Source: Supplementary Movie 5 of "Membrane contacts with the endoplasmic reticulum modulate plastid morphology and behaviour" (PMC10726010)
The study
The authors use time-lapse confocal imaging of living, stably transformed Arabidopsis thaliana to study how plastids and the endoplasmic reticulum (ER) behave relative to each other. Plastids sporadically form thin, stroma-filled tubules called stromules.

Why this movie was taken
It follows plastids in a triple transgenic line. BnCLIP1-eGFP (bright green) labels small punctae on the plastid envelope and is used as a candidate membrane contact site marker; RFP-HDEL (red) labels the ER lumen; a stroma-targeted YFP labels the plastid stroma, including any stromules. Chlorophyll autofluorescence is false-coloured blue. Three stacked panels show the same field, apparently green with blue (top), red with blue (middle) and the merge (bottom); this layout, and how YFP is displayed, are inferred from the frames. The caption gives 23 frames over 230 s (about 10 s apart); the related figure says 300 s. Each frame seems to be repeated many times in the file. Scale bar 5 µm. The tissue is not stated for this movie.

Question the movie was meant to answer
How do the plastids, their envelope punctae and the neighbouring ER change in shape and position relative to one another over time?

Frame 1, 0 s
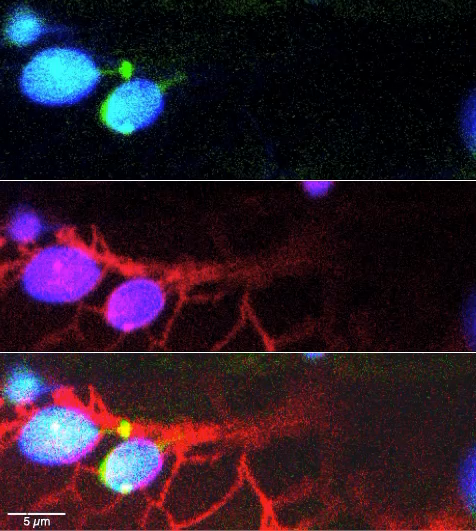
Plastids in this plant cell lie in a thin cytoplasm threaded by ER. Each is bounded by a double envelope around stroma and chlorophyll-bearing thylakoids, and can push out a stromule, a stroma-filled tubule without thylakoids. In other work, actin-myosin activity remodels the ER and drives streaming, microtubules also influence stromules, and stromules often run along ER tubules. Membrane contact sites, where lipids are thought to pass between ER and envelope, could couple the two; BnCLIP1-eGFP is a candidate marker for them. The movie tests whether punctae, envelope and ER move together.

At the start, two plastids about 5 and 7 µm long sit against a dense ER strand that gives way to open, branched tubules. The larger plastid already has a short, thin extension free of chlorophyll, probably a stromule, ending at or beside a bright CLIP1 puncta that overlaps the strand. The smaller has a fainter protrusion reaching the same strand, plus bright patches on its envelope, one a crescent. eGFP and YFP overlap spectrally, so stroma and CLIP1 cannot be fully separated in the extensions. Overlap at this resolution shows proximity, not tethering; shared movement would strengthen that case without proving it.

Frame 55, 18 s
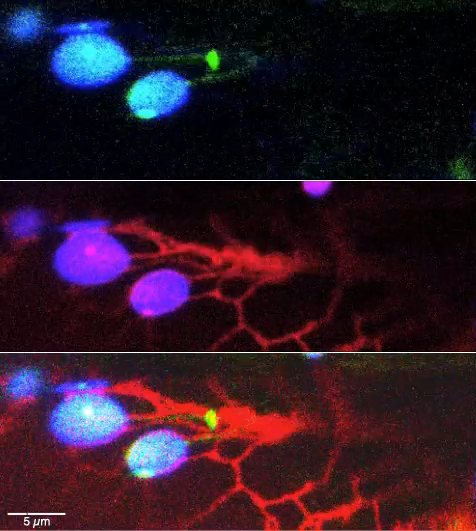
The larger plastid's extension is drawn out into a long, thin stromule, from about 2 to 7 µm, with the CLIP1 puncta still at or beside its visible end. Both plastid bodies shift the same way by only 2-3 µm while the puncta travels 7-8 µm, so the stromule truly lengthens rather than being carried along. The puncta creeps about 1 µm over 12 s, then runs at roughly 1 µm/s; absolute speed is uncertain because labels and caption spacing disagree.

The dense ER strand slides and reorganises in the same direction, its bulk gathering ahead of the puncta and thinner strands trailing back to the plastids. The smaller plastid's protrusion also lengthens, to about 5-6 µm, and its faint end lies several micrometres ahead of the puncta, so a bright puncta is not needed for extension. In Nicotiana, stromules extend along microtubules at about 0.15 µm/s, with actin as anchor points (PMC5815851). This run is several times faster, so actin-myosin pull on the tips or through ER, or shared streaming, is more likely, though no cytoskeleton is labelled. ER-marker signal lies along both stromules, although YFP bleed-through could contribute.

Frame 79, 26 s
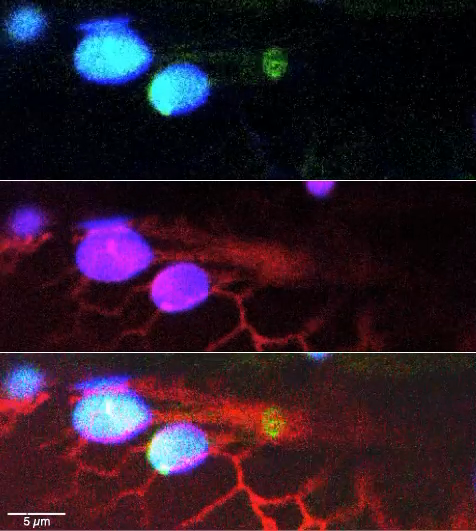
The stromule of the larger plastid probably keeps lengthening. Its CLIP1 puncta advances steadily by about 5 µm while both plastid bodies follow by only about 2 µm, widening the gap from plastid edge to puncta from roughly 7 to 10-11 µm. The stromule itself is now too faint to trace continuously. Nearby ER junctions and two other plastids barely move, so this is directed transport rather than sample drift.

The puncta has gone from the rear of the dense ER mass to well inside it, because the ER front hardly advances. That weakens the idea that the two move as one rigid unit; the puncta may slide along the ER, or both may follow the same actin track. Puncta and strand blur together while the plastids and junctions stay sharp, so they have probably left the focal plane; the puncta's larger, mottled look need not mean it is dispersing. Fine ER tubules appear beneath the plastids, either remodelled there or newly in focus.

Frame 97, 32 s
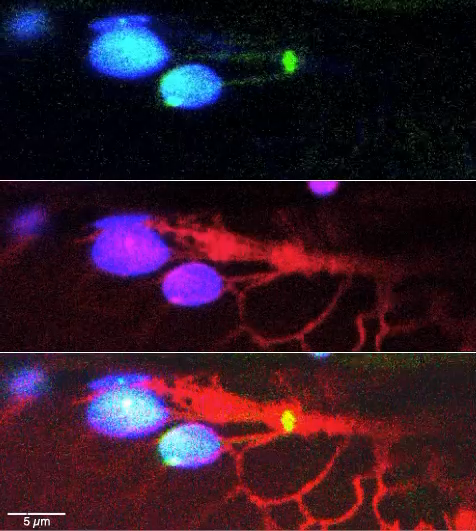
The stromules have stopped lengthening, and plastid bodies, stromules and CLIP1 puncta now travel together. The larger plastid advances about 1.5 µm and the puncta and smaller plastid just over 1 µm, so the gap from the larger plastid to the puncta holds near 10-11 µm. The puncta has slowed sharply and the bodies now keep pace, probably because tension along the stromules tows them or the same stream carries everything. It sharpens back into one compact spot, supporting defocus rather than dispersal earlier. Both stromules are traceable again and converge on the ER strand, with the smaller plastid's ending just short of the puncta.

The ER is far more active. A broad, perforated mass appears beside the larger plastid, and its bulk comes to lie midway to the puncta, while the strand tapers well beyond it. Some of this is refocusing, but ER probably streams past a slow puncta, arguing against a rigid tie to the whole strand; a local contact remains possible. The nearby ER polygon reshapes, but its junction beside the smaller plastid stays nearly fixed.

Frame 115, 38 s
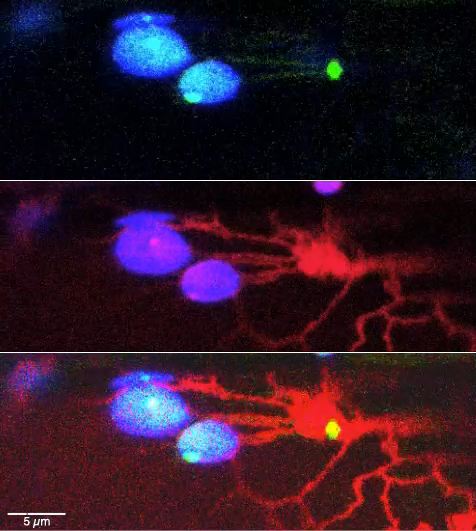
Stromule growth resumes, so the earlier halt was only a pause. The CLIP1 puncta advances steadily by about 4 µm while the plastid bodies follow by only 1.5-2 µm, widening the gap from larger plastid to puncta from about 10.5 to 12.5 µm. Both stromules still run faintly toward the puncta, and the larger plastid's leading side is slightly drawn out, consistent with pull along its stromule.

The broad ER mass beside the larger plastid collapses into separate strands as its bulk surges forward and gathers around the puncta. Once it catches up, the two advance at similar speed, with the puncta near its leading edge. ER strands remain stretched back to the plastids, two following the stromules' course. This shared travel fits a local ER-envelope link better than before, but a common actin-myosin track would also explain it.

The ER polygon's near side stays put and dims as the smaller plastid reaches it, so this cortical ER is probably anchored separately from the moving strand.

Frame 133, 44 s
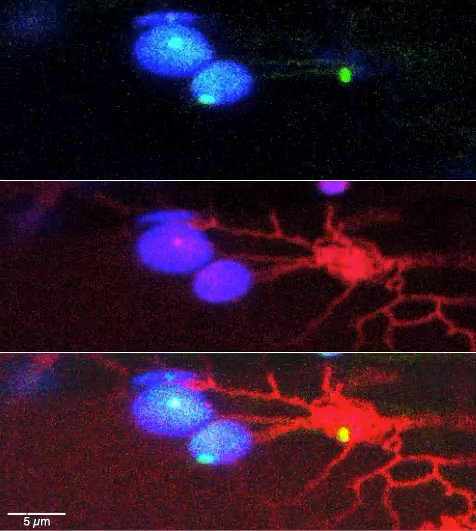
The stromules have stopped lengthening again, and the plastid bodies are catching up with the CLIP1 puncta. The larger plastid advances steadily by about 2 µm while the puncta moves about 1 µm, mostly at first, and then almost stalls, so their gap shrinks from about 12.5 to 11.5 µm. The smaller plastid keeps pace with the puncta, letting the larger one close on it. Both faint stromules remain fairly straight, so the larger plastid is probably drawing its tubule's slack back into its envelope, by elastic recoil or while being towed.

The ER mass first moves with the puncta, then continues past it, advancing over 2 µm in total. The puncta slips from near its leading edge to its flank, again weakening a rigid tie to the bulk ER; a sliding or local contact remains possible.

Meanwhile, strands toward the plastids thin, and the near and lower sides of the ER polygon beside the smaller plastid fade from view while its far wall stays in place. Stroma signal in both plastids drops over the same seconds although ER farther ahead stays sharp, so the plastids and the ER beside them are probably leaving the focal plane; dismantling of the polygon is not shown.

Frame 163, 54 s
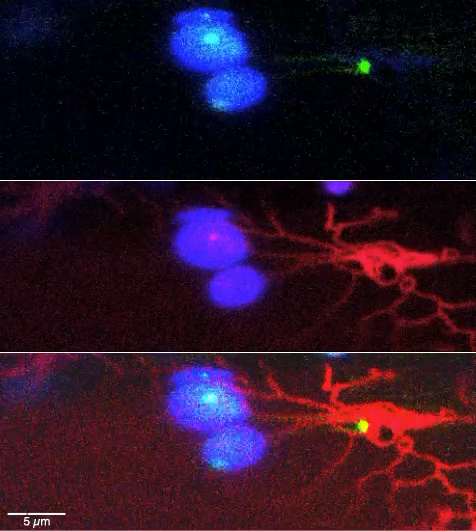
The larger plastid is now catching up quickly, and its stromule shortens as the gap to the CLIP1 puncta falls from about 11.5 to 10 µm. The puncta moves just under 2 µm, mostly early, then nearly stalls, while the larger plastid keeps advancing for a total of about 3 µm and slides up alongside its neighbour, which still leads by just over 1 µm. The smaller plastid starts late and covers only just over 1 µm, so the two are not hauled as one unit. Because the larger body keeps moving after the puncta stalls, elastic recoil of its stromule or its own actin-myosin transport probably contributes. Both stromules still converge near the puncta, which may be held by a local anchor.

The compact ER mass stretches several micrometres forward into a tapered, perforated sheet, leaving the puncta at its rear. This again argues against a rigid tie to the bulk ER, but not against a local contact. Side branches above the mass stay put while it flows past, suggesting separately anchored cortical ER. The smaller plastid's crescent dims together with the stroma of both plastids, so defocus explains this better than loss of CLIP1.

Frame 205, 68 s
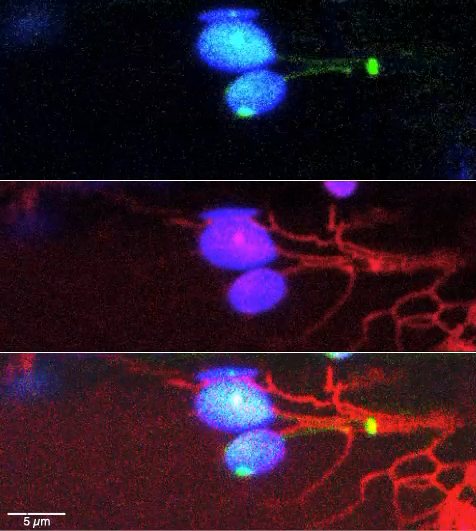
The CLIP1 puncta is now almost parked, while both plastids close on it and their stromules shorten. It advances less than 1 µm, whereas the larger plastid gains just over 2 µm and the smaller nearly 2 µm. The larger body runs in two bouts with a pause near 60 s, while the smaller one speeds up late. The larger plastid's gap to the puncta falls from about 10 to 8.5 µm. Stroma in both bodies fades until about 60 s and then returns with the stromules, marking a passing focus change. The smaller plastid's stromule now brightens only as far as a small dot about 2 µm short of the puncta, so its tip may have slipped behind. Without obvious slack, the tubules are probably being reabsorbed, by recoil or transport toward a held tip.

The bulk ER drains away and opens into tubules and polygons beyond the puncta, so the puncta was not tied to that mass. A small ER knot remains at the puncta, and strands line the stromules between nearly fixed ER junctions. This fits a local, anchored ER-envelope contact. However, ER-channel signal inside both plastids rises and falls with their stroma, so YFP bleed-through is likely there, and eGFP might add to the knot too.

The smaller plastid's CLIP1 crescent brightens as focus returns, and the curved ER wall beside it resharpens in place, so both earlier dimmings were largely defocus.

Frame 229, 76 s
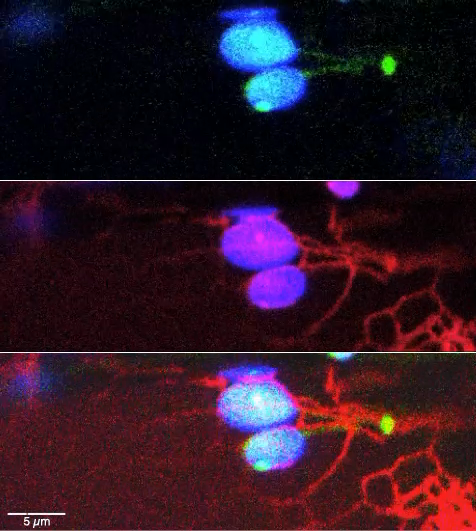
The stalled CLIP1 puncta sets off again, and both plastids travel with it. It barely moves at first, then advances in steps by about 1.4 µm, while the larger plastid gains about 1.9 µm and the smaller about 1.7 µm, again fastest at the end. The larger plastid's gap to the puncta shrinks only from about 8.5 to 8 µm, so its stromule shortens slightly while the whole assembly moves. Any anchor at the puncta was therefore temporary.

The small ER knot advances with the puncta while the junction just behind it and the branch above stay nearly fixed. This fits a local ER-envelope link, though a shared actin track remains possible. The smaller plastid's CLIP1 crescent gains its own ER-channel spot from about 72 s as it brightens, so bleed-through, or an ER contact there too, could produce such a knot.

ER strands ahead of the larger plastid draw together into a tight braid and the strand beyond the puncta thins, while the perforated ER mass below expands, probably through streaming and tubule fusion, with some refocusing possible.

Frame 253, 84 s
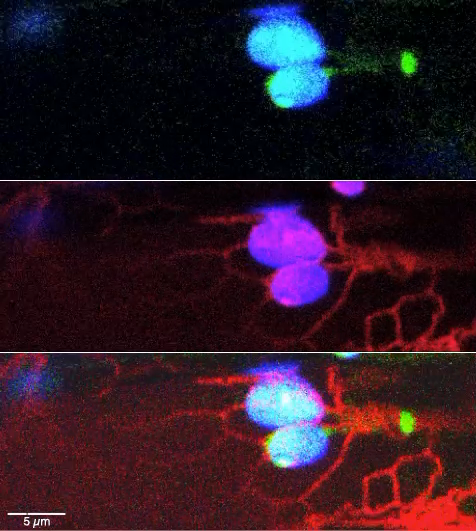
The plastids and CLIP1 puncta keep travelling together, and the larger plastid again draws its stromule in slightly. The larger plastid advances about 2.4 µm, the smaller 2 µm and the puncta 1.8 µm. The gap from the larger plastid to the puncta falls from about 8 to 7.3 µm, while the smaller plastid's gap barely changes. The puncta moves in uneven steps but the larger body moves more steadily, so the body is probably transported partly by itself or by streaming, beyond any pull from the tip.

The tight ER braid loosens into a broad patch lying behind the puncta, which now sits at its leading edge. ER signal at the puncta weakens by about a quarter while CLIP1 there stays bright, so the knot is not simply a constant bleed-through image; the patch's blur suggests defocus contributes. Over the same seconds the smaller plastid's CLIP1 patch gains ER-channel signal as it brightens, so bleed-through stays plausible there.

Meanwhile the branch and junction ahead of the plastids stay put, and ER tubules become clearer behind both bodies, probably trailing from them. The sheet-like ER below withdraws from two stable polygons.

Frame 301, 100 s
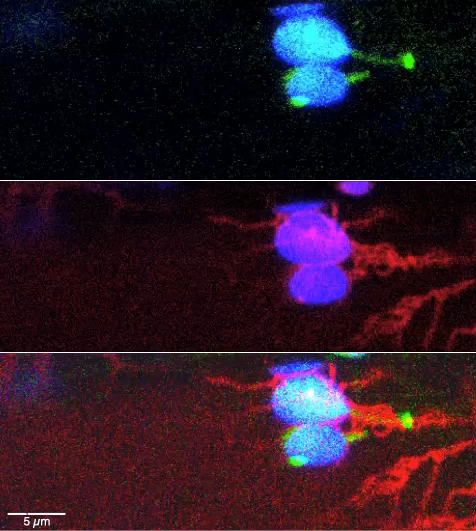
The larger plastid reels itself in toward a CLIP1 puncta that is held nearly still. Its body advances about 2.3 µm, quickest in the first few seconds when it draws level with its neighbour, then slowly. The puncta creeps forward about 0.5 µm and then slips back, so the gap falls from about 7.3 to 5 µm. The shortening stromule, blurred at first, sharpens into a straight tubule reaching the puncta, and its base tapers to a point, consistent with tension and reabsorption into the body.

The smaller plastid advances nearly 2 µm, but its stromule, about 3.5 µm long when clearest, retracts to under 2 µm. Its visible tip moves backward by over 1 µm and has no bright puncta. Probably it lost its grip while the puncta-tipped stromule stayed held, though defocus could hide its end.

The blurred ER patch resolves into small rings and strands running to and past the puncta, consistent with a local anchor. Until about 92 s the puncta blurs and its ER signal is weak; both sharpen together afterwards. The two polygons called stable collapse as dense ER sweeps through them into a branched strand. The smaller plastid's ER-channel spot peaks near 90 s and fades as its CLIP1 patch shrinks and its stroma dims, which is what bleed-through would give.

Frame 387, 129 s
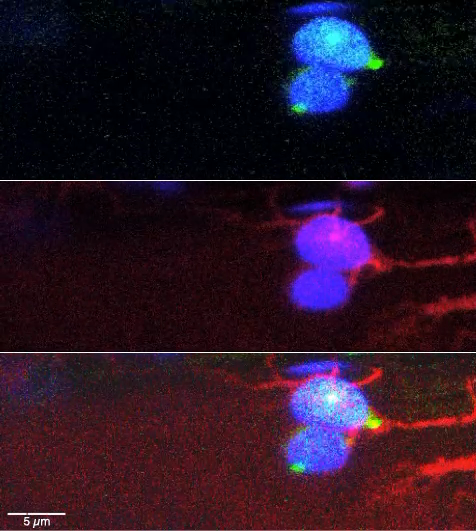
The stromule lets go and snaps back, leaving its CLIP1 puncta parked on the larger plastid's tip. The puncta first creeps forward about 1 µm until 106 s, holding the tubule at 5-5.5 µm. It then slips back slowly for a few seconds, accelerates to about 0.7 µm/s and stops abruptly at the body by 116 s, a retreat of about 4 µm. The body advances only about 1.7 µm over the whole interval and hardly moves during the snap, so this collapse comes mainly from the tip retracting. Probably a grip ahead of the tip began to slide and then failed, and envelope tension drew the tubule in, though motor-driven return is possible. The smaller plastid's stromule dwindles to a trace as its body slips back about 0.6 µm and then recovers.

The ER-channel knot reverses with the puncta, as a local ER-envelope link would predict, but bleed-through from the bright CLIP1 spot would do the same. The strand beyond is better evidence: it thins to a taut-looking tubule still reaching the plastid's tip, so the ER was not left behind. The upper branch stays put, while the lower ER network blurs and largely disappears, through remodelling or defocus.

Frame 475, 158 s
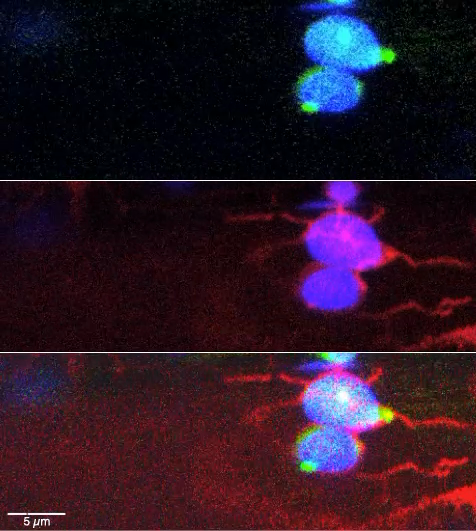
The system has gone quiet after the snap-back: the stromule does not regrow, and the CLIP1 puncta rides on the larger plastid's tip. Both plastids and the puncta creep forward together by only about 1 µm, roughly half the larger body's earlier pace. The tip is drawn slightly into a beak with the puncta on its end, perhaps under weak residual pull, too little to extend a tubule.

An ER tubule still meets the puncta but, nearly straight until about 144 s, becomes kinked as the tip creeps toward it. Lost tension or the plastid's advance toward it could create this slack. The association outlasting the stromule favours a local ER-envelope link, without proving one. ER also lines both plastid margins more clearly, while the upper branch stays put as the larger plastid slides up to it.

The lower ER gathers into a dense mass, then withdraws to reveal fine, looped tubules, partly through refocusing. Another plastid carrying marker signal enters from above. CLIP1 along the smaller plastid's rim brightens as its stroma returns, so a focus shift probably explains much of this.

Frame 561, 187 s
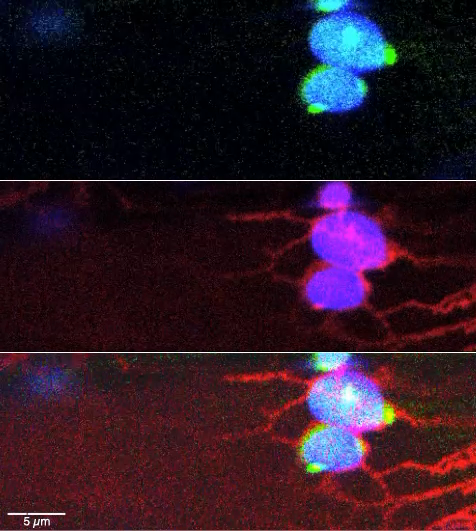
The larger plastid makes one more weak attempt at a stromule, then takes it back. The CLIP1 puncta jumps about 1 µm ahead early on and draws the plastid's beak into a short stalk. It holds there with only slight further advance until about 176 s, then slips back by about 1 µm in the last 10 s to sit flush on the tip. The body itself gains only about 0.5 µm, so this is the tip being pulled and released, probably by a brief actin-myosin or ER grip against envelope tension.

The ER tubule meeting the puncta straightens as the stalk extends and bends again near the puncta once the tip starts back. This pattern supports slack over remodelling as the cause of the earlier kink and fits a local ER-envelope link, though both could follow one track.

The dense ER below swells, then withdraws, leaving polygons beneath the smaller plastid, and another forms behind the pair. The smaller plastid's CLIP1 patch again has an ER-channel spot, which becomes bright, so bleed-through stays open.

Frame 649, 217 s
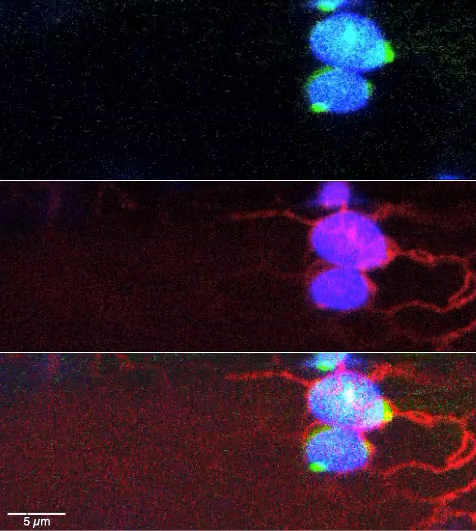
The larger plastid stays at rest, with no new stromule: its CLIP1 puncta remains pressed on the beaked tip, mostly as a flattened cap, and body and puncta barely move. The smaller plastid edges forward by only about 0.5 µm. Whatever pulled the tip has probably let go, or weakened, leaving envelope tension to hold it in.

The ER keeps remodelling around these parked plastids. The tubule ahead of the puncta broadens and blurs, then sharpens by 217 s into a wavy strand with a small loop, joining a curved tubule that closes a large polygon with the lower strand. Behind the pair, a polygon network builds until about 212 s and then disappears, as do the polygons under the smaller plastid. Because that plastid's stroma also dims in the same step, part of this last change is probably a focus shift.

ER signal at the puncta dips slightly at 206-210 s and returns while CLIP1 stays bright, but ER around it dims in step and its CLIP1 signal is too bright on display to show small changes. This fits a persistent local association without excluding bleed-through.

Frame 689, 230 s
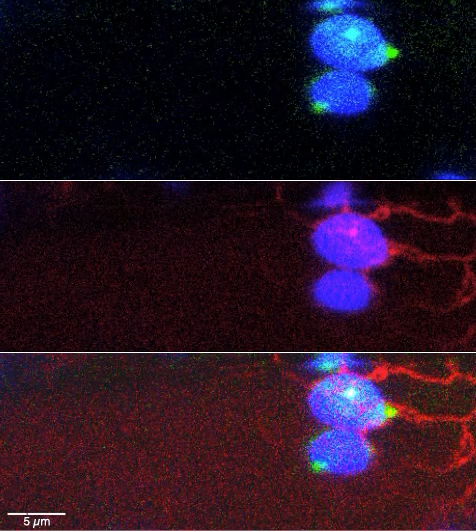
The larger plastid's tip is drawn out again, but only barely. Its CLIP1 puncta changes from a flattened cap to a compact nub, and its outer edge advances about 0.3 µm, mostly in the last few seconds, while the body hardly moves; no true stromule forms. A weak residual pull is possible, but a focus change or small rotation could also reshape the cap.

The ER tubule ahead still meets the puncta and keeps its bends near it, so this small advance comes without visible straightening. It is therefore no sign of renewed tension through an ER-envelope link.

The lower side of the large ER polygon and the strand behind the plastids fade, while the upper branch sharpens and gains a small knot beside the larger plastid. The stroma of both plastids and the smaller one's CLIP1 patch dim too, so a focus shift probably explains much of this. The larger plastid's internal spot stays bright while its stroma dims, so it is probably not spread evenly through the stroma.

Across the movie, the puncta follows the local ER better than the bulk, which supports association without proving a membrane contact site.

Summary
Plastids in this cell travel through ER-threaded cytoplasm and change shape as their envelope is pulled out and recoils. From 0 to 38 s, the larger plastid's CLIP1 puncta ran ahead faster than the body, at up to about 1 µm/s, drawing a short extension into a stromule about 12 µm long, with pauses. From 44 to 100 s the puncta slowed and the body caught up, shortening the stromule to about 5 µm. The smaller plastid's stromule, which had no comparably bright puncta at its tip, also grew and then withdrew. Between about 108 and 116 s the larger plastid's stromule slid and then snapped back by about 4 µm, leaving the puncta on the body. Only a weak, reversed tip extension followed, at 162-186 s, with a barely measurable advance near 230 s. Bulk ER gathered, flowed past and dispersed, while a local ER knot or tubule usually stayed with the puncta. Probably actin-myosin activity or streaming supplied the pull and envelope tension the recoil; neither was visualised. In other work, microtubules guide slower stromule extension and actin provides anchor points (PMC5815851). Times follow the labels, so absolute rates are uncertain.

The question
The movie answers this partly. It shows clearly that the puncta marks or lies near a mobile stromule tip: ahead of the body at 0-38 s, approached by it through 100 s, and retracted onto it by 116 s. It also shows that puncta and bulk ER are not rigidly joined, because the ER mass passes the puncta at 44-54 s. Local ER follows more closely: a tubule still meets the puncta after the snap-back and at 230 s, and it straightens and bends as the tip is pulled and released at 162-186 s. The knot that moves with the puncta at 76 s and reverses with it by 116 s is weaker evidence. ER-channel signal inside both plastids rises and falls with their stroma, and that at the smaller plastid's CLIP1 patch often changes with its brightness, so bleed-through is likely. Focus shifts near 44-64, 118-150 and 216-230 s and a possible shared actin track also prevent proof of tethering or of which structure pulls.

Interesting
First, tip-first travel (0-116 s). The larger plastid's tip advanced and then its body closed the gap, like one inchworm step. The stromule might help position plastids, as proposed from the matching directions of stromules and chloroplast movement in Nicotiana (PMC5815851), but streaming could move the body independently. Confidence is moderate for the sequence, low for the function. Test by laser-cutting stromules and by tracking plastids with actin and microtubules labelled or inhibited.

Second, unequal grip (about 66-116 s). The smaller plastid's stromule ended short of the puncta by about 68 s and had nearly withdrawn by 100 s, while the puncta-tipped one held until about 108 s. Puncta might mark stronger attachment sites. Confidence is low, with one pair and possible defocus. Compare many stromule lifetimes with and without puncta, including in *clip1* mutants, and pull plastids with optical tweezers.

Third, a persistent bright internal spot in the larger plastid, present in both the green and ER-marker channels from 0 to 230 s. It stays bright when the surrounding stroma dims out of focus, near 58 s and after 218 s, so it lies at another depth or is much brighter than the stroma. It could be a stromal inclusion, a CLIP1 site on the envelope above or below, or bleed-through from either. Its persistence is clear, its identity unknown. Test with single-marker lines, spectral unmixing and z-stacks.

